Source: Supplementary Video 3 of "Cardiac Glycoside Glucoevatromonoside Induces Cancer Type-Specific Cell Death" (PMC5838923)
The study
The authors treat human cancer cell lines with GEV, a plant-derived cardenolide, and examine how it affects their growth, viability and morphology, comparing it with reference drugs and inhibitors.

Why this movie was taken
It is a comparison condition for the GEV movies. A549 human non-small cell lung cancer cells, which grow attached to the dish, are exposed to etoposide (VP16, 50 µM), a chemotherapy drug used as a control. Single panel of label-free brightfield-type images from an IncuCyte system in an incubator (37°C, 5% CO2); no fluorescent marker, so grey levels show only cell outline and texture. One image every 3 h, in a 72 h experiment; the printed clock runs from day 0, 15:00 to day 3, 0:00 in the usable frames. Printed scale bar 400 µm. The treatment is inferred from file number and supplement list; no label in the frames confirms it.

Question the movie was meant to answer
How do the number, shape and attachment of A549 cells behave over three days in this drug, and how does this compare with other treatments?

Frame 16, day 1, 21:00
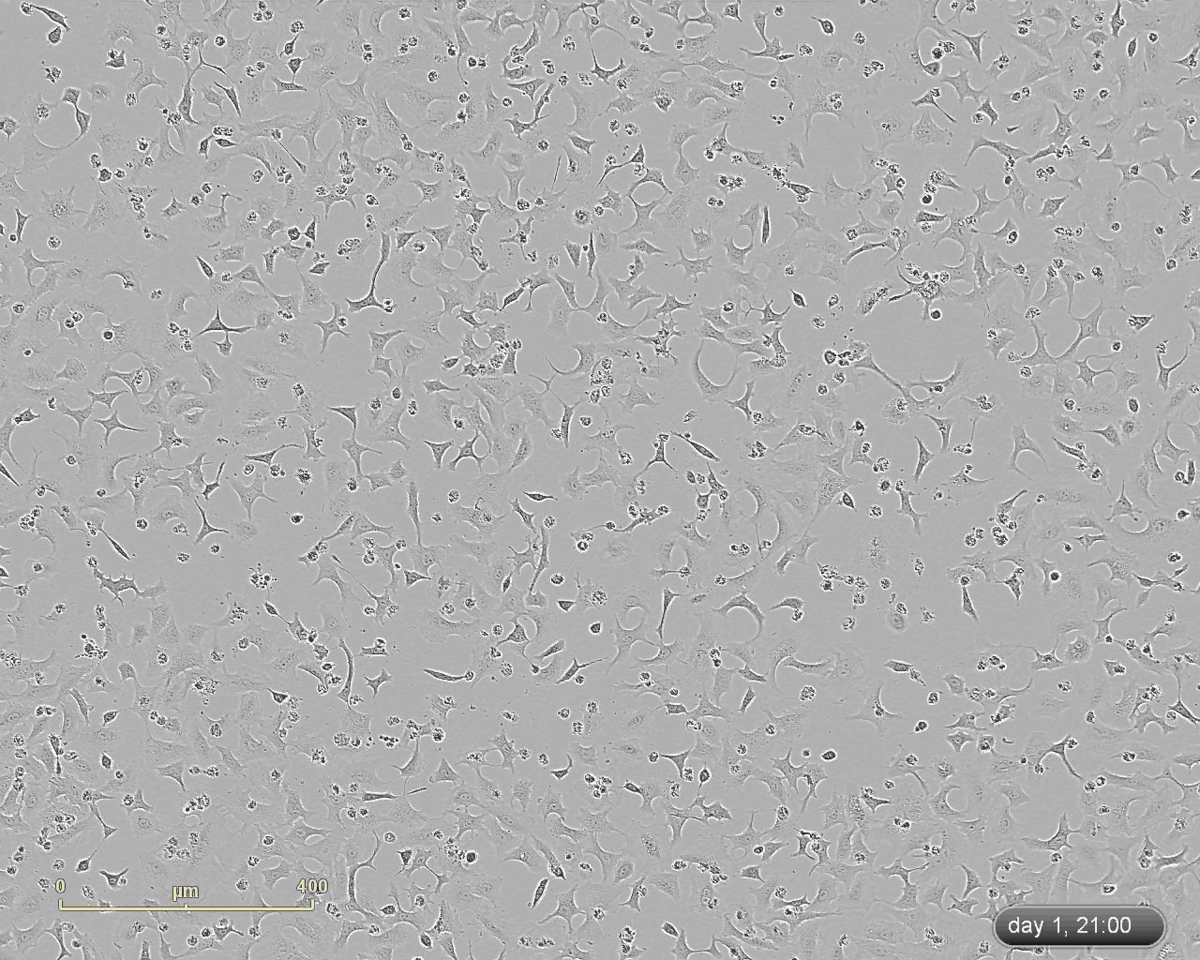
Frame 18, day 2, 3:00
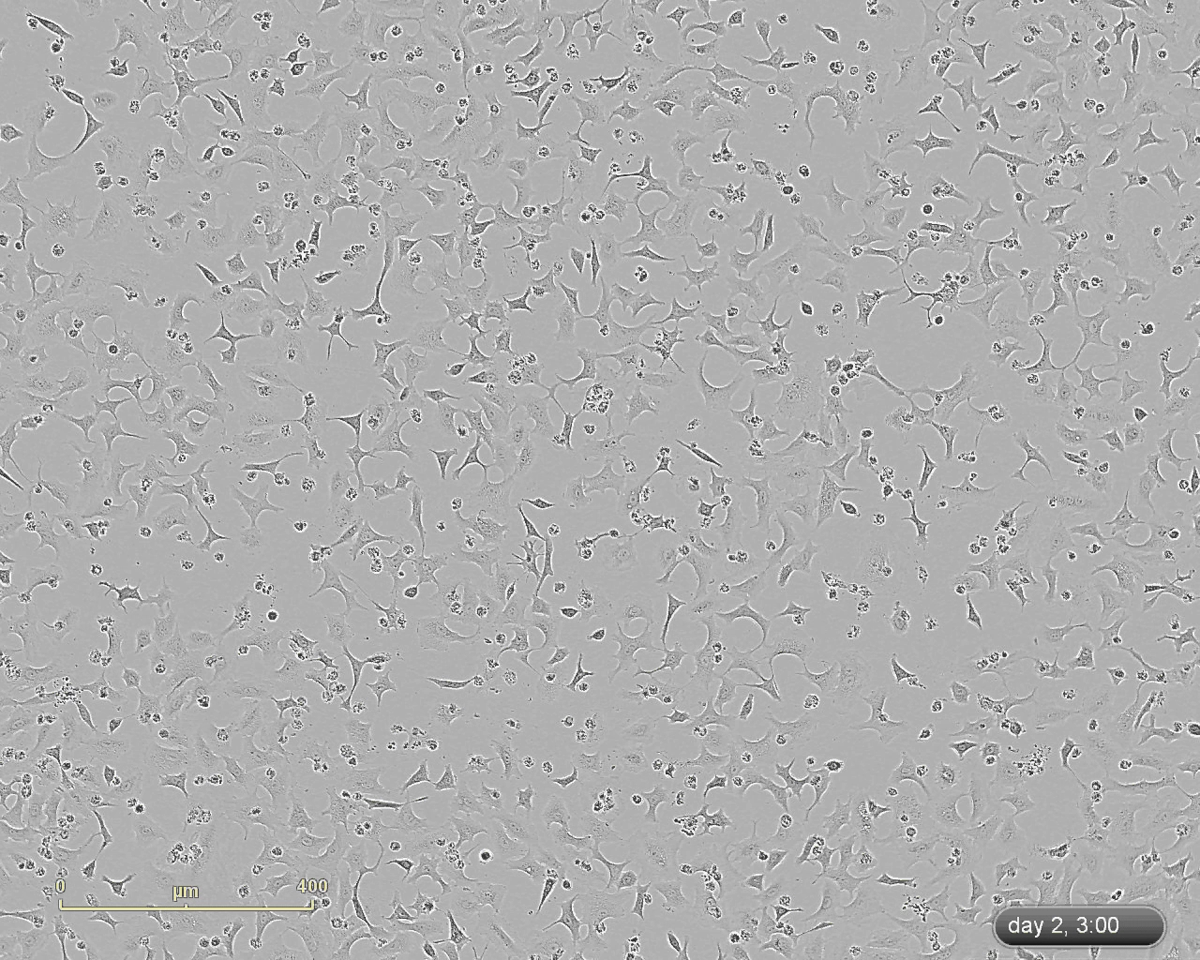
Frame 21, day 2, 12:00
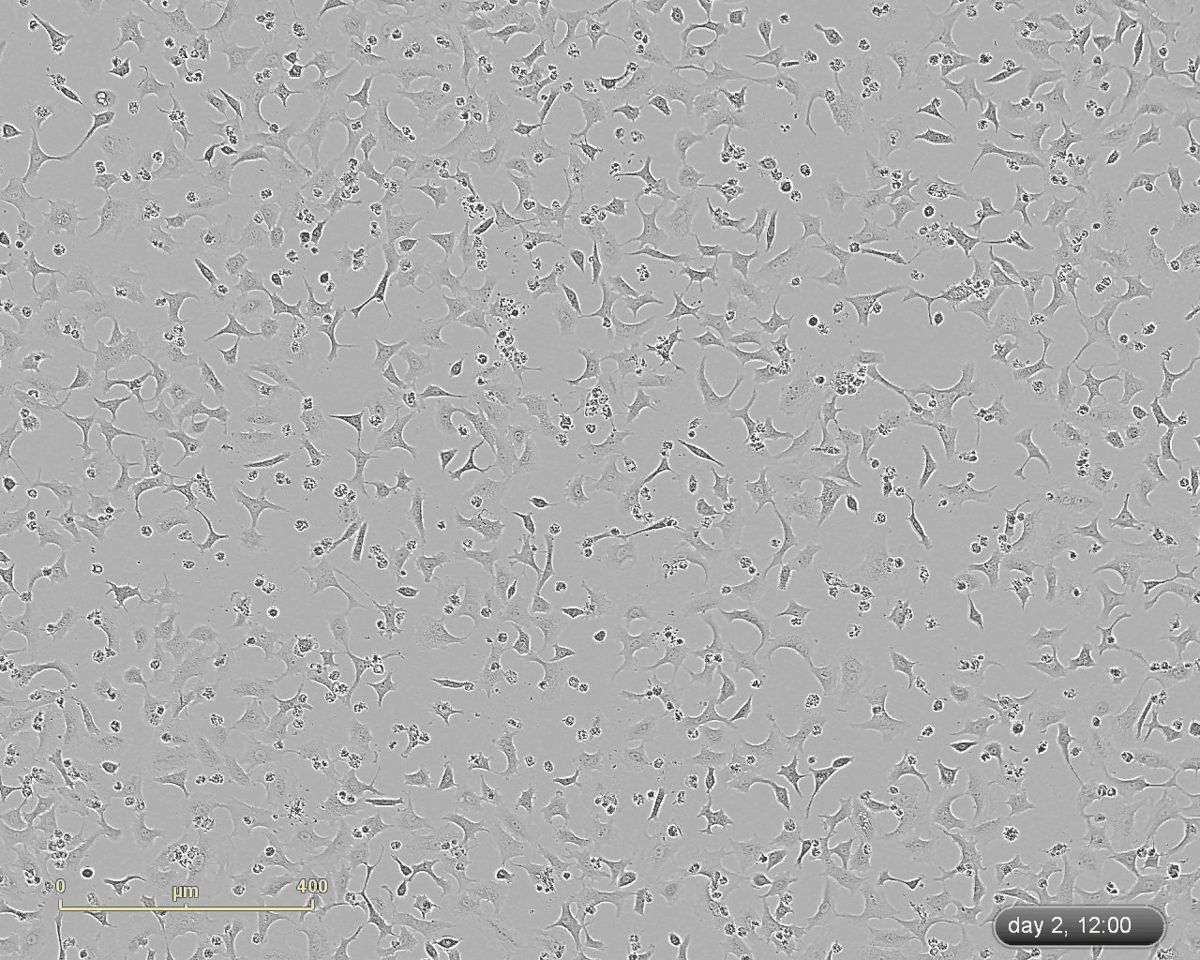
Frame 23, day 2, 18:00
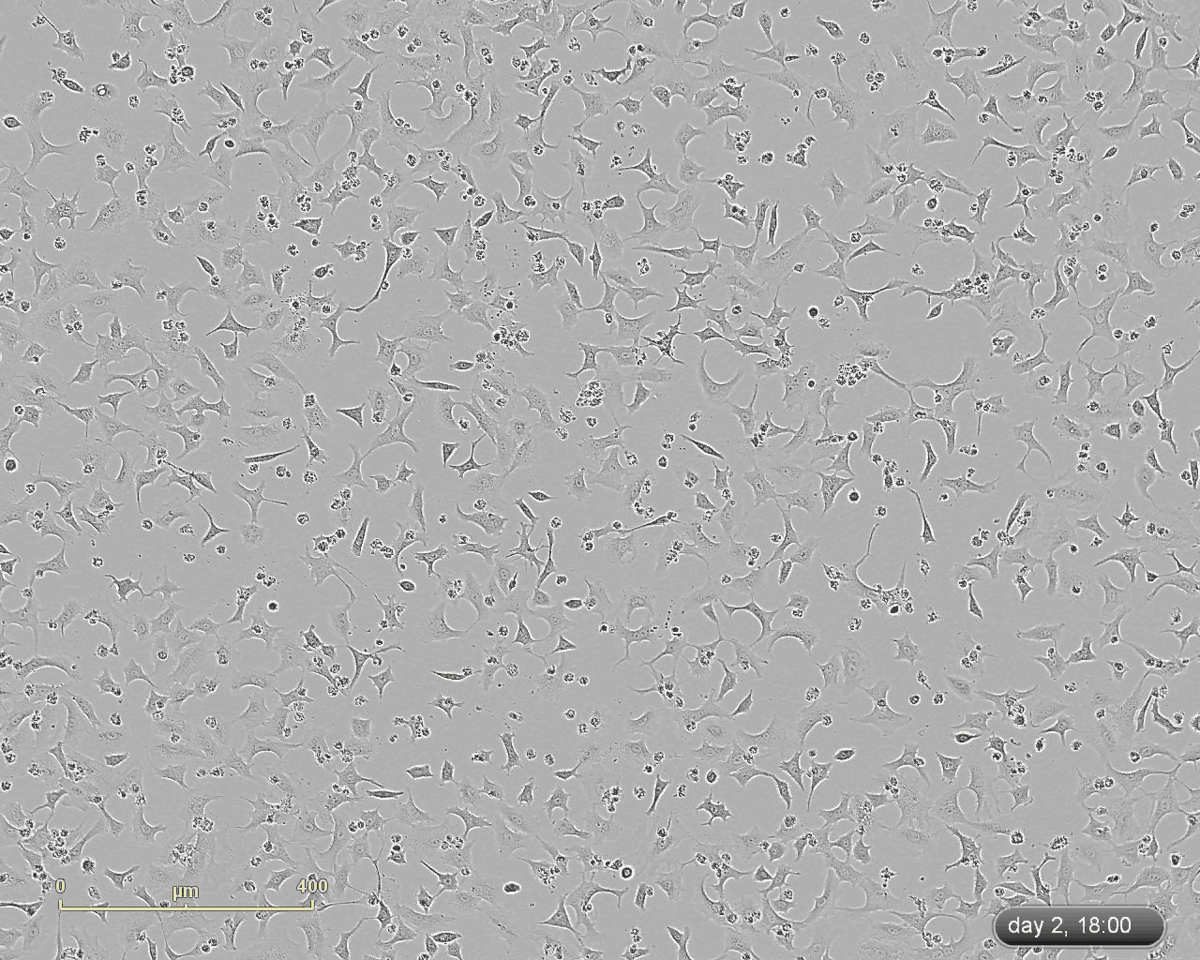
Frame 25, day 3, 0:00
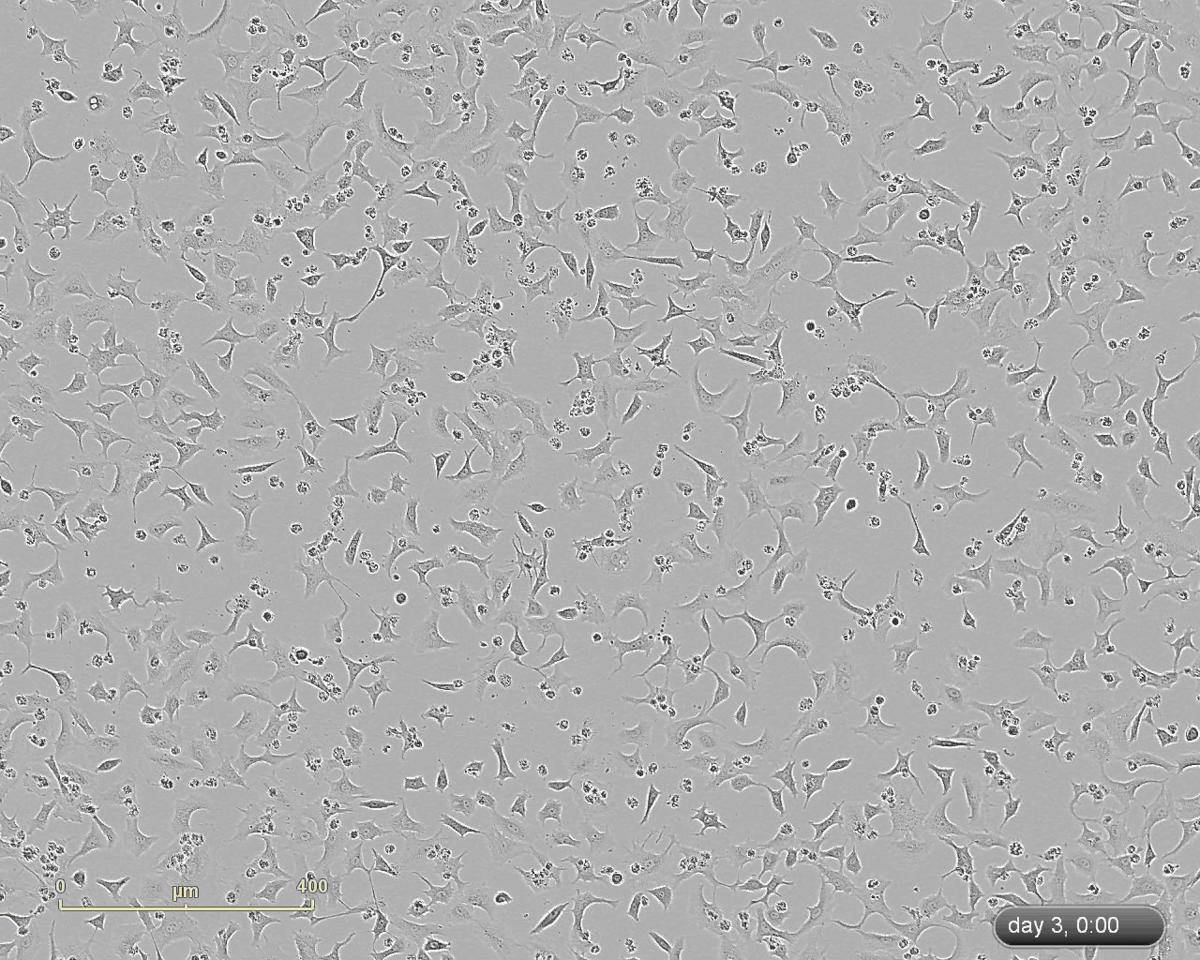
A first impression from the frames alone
Late, smooth, dark round cells that stay whole for many hours, unlike the beaded deaths. Seen in frames: a dark spindle, compact since about day 1, becomes a smooth, haloed sphere around day 2, 9:00 and seems to remain round, unfragmented and nearly in place to day 3, 0:00, about 15 h. A dark oval lower down seems to do the same at about day 2, 15:00 to 18:00, and a third round cell by the right edge lasts from about day 2, 3:00. Established knowledge: A549 mitosis normally takes about an hour or so, and apoptosis usually blebs and fragments. Inference: these could be damaged cells stalled in an attempted mitosis, a non-fragmenting death, or viable cells that released most of their adhesions without dying. The notes treat rounding mainly as either brief mitosis or beaded apoptosis, so this class is unexplained. Identity is tracked by position at 3 h spacing, so confidence is moderate.

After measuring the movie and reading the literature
Shrunken cells stay round; one stretches out again
In the etoposide movie five followed lung cancer cells shrink and turn into small smooth balls that mostly stay whole for hours, and one of the five appears to stretch out again after 12 to 15 hours without dividing; whether the balls are alive was not tested.

The frames cannot show whether these cells are alive, in mitosis or dying, because there is no marker and only one image every 3 h. What can be seen is shape. In the etoposide movie (drug inferred from file number) I followed five cells that shrank and became small, smooth, haloed balls. After registration to 0.1 px, the reader's main cell, A, goes from stellate to spindle to a sphere in every frame from 20 to 25, at least 15 h. D is round for at least 21 h and E is round or oval for about 36 h.

The other two cells differ from the first description. B rounds at frame 19, elongates, and rounds again at frame 23. C is a sphere at frames 16-20, oval at 21 and a spindle at 22-25, with no other body entering a wide crop. So one of five shows a long reversal, one of five a brief one, and three of five none. C was also the only clear long reversal among 12 census tracks viewed, with one doubtful brief case at the frame edge. C lies beside a neighbour's process when it elongates, so contact may have helped.

Size argues against stalled mitosis. Eleven eye-picked mitotic-looking cells in the untreated movie enclose 85-148 px and are round for one frame; A, C and D enclose 50-69 px and B 72-78. E once reached 90 px, inside that range, and the comparison crosses movies, so slippage is unlikely but not excluded. For A, D and E a dead intact ball fits as well; D looks ragged, and another compact cell broke up at frame 22.

The best account is that shrunken interphase cells lose adhesion and contract to a sphere, sometimes on the way to death and sometimes reversibly. That mechanism is inferred. It is not etoposide-specific: persistent small round bodies appear in three of five other movies, including the untreated one. Long reversal was seen in none of those five, but was not screened systematically.

The paper reports shrinkage, fusiform shape, detachment and fragmentation under VP16, and Figure 2F shows stills to 48 h. Figure 3 and the supplementary pictures were not opened. The nearest work opened describes viable, reversible interphase rounding after enzymatic detachment; recovery of dying cells is known after washout. What is left as new is one cell elongating again, apparently with drug present. Imaging every few minutes with caspase, dye-exclusion and nuclear reporters would test it.

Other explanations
1. Non-fragmenting death or a condensed dead ball (about 20% as main explanation; about even odds for A, D or E individually). For: dark, still, persistent; 3 of 5 never reverse; D ragged; a compact cell at (599,633) became two pieces at f22, then one small ball. Against: C, and briefly B, elongate again (2 of 5).
2. Stalled mitosis or slippage (about 10%). For: hours round then elongation without division fits slippage; E reached 90 px. Against: A, C and D are smaller than the 11 control mitoses, and were compact spindles first; C returns to a small spindle, not a large flat cell. The size test is weak: 30 of 198 candidates viewed, classified by eye, in another movie and drug condition.
3. Identity swap (about 4%). Against: 5 px or less per frame in A, gradual change in C, no second body in the wide crop. 3 h sampling leaves room.
4. Focus, splice or display artefact (about 1%): neighbours unchanged, registration clean, only the last frame duplicated.

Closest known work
Nearest opened: PMC10165398 (passages). Same: interphase cells that lose adhesion round up, stay viable and can respread. Different: Accutase on HeLa over minutes, respread after transfer to a substrate. Left as new: one A549 cell apparently doing this unprompted after 12-15 h, with etoposide presumably present.
PMC5838923 (source, passages and Figure 2): same movie and shrinkage-fusiform-detachment order; no duration or reversal in parts read.
PMC5655817 (passages): anastasis; shrunken, blebbing, caspase-positive cells recover after washout, and most die if the toxin stays. C did not visibly bleb and no washout is described.
PMC3599314 (passages): 0.75-3 uM etoposide in A549, polyploidy, cytoskeletal collapse and features read as mitotic catastrophe; no tracking of round cells in the passages read. Its mitotic catastrophe reading favours rival 2.
PMC3942480 (abstract only): ROCK1 in doxorubicin-induced fibroblast detachment. PMC12609888 (abstract only): detached lung cancer lines can reattach.

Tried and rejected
The first mitosis search by bright-ring area favoured large cells, so it was replaced by a brief-round search without a large-size cut (30 of 198 candidates shown, 11 judged single-body mitoses by eye; small candidates of 47-75 px were mostly paired daughters or debris and were left out). Census counts were not compared as rates across movies: the zVAD movie has a darker background and gave more tracks (24 of 4 or more detections against 10), and untreated gave 1, but thresholds are not equivalent. The relaxed spindle-to-round search missed C's return to a spindle and picked up apoptotic bodies, so fates were read by eye. No direct paper on spontaneous reversal of rounding under etoposide appeared in checks, which cover only open titles and abstracts.

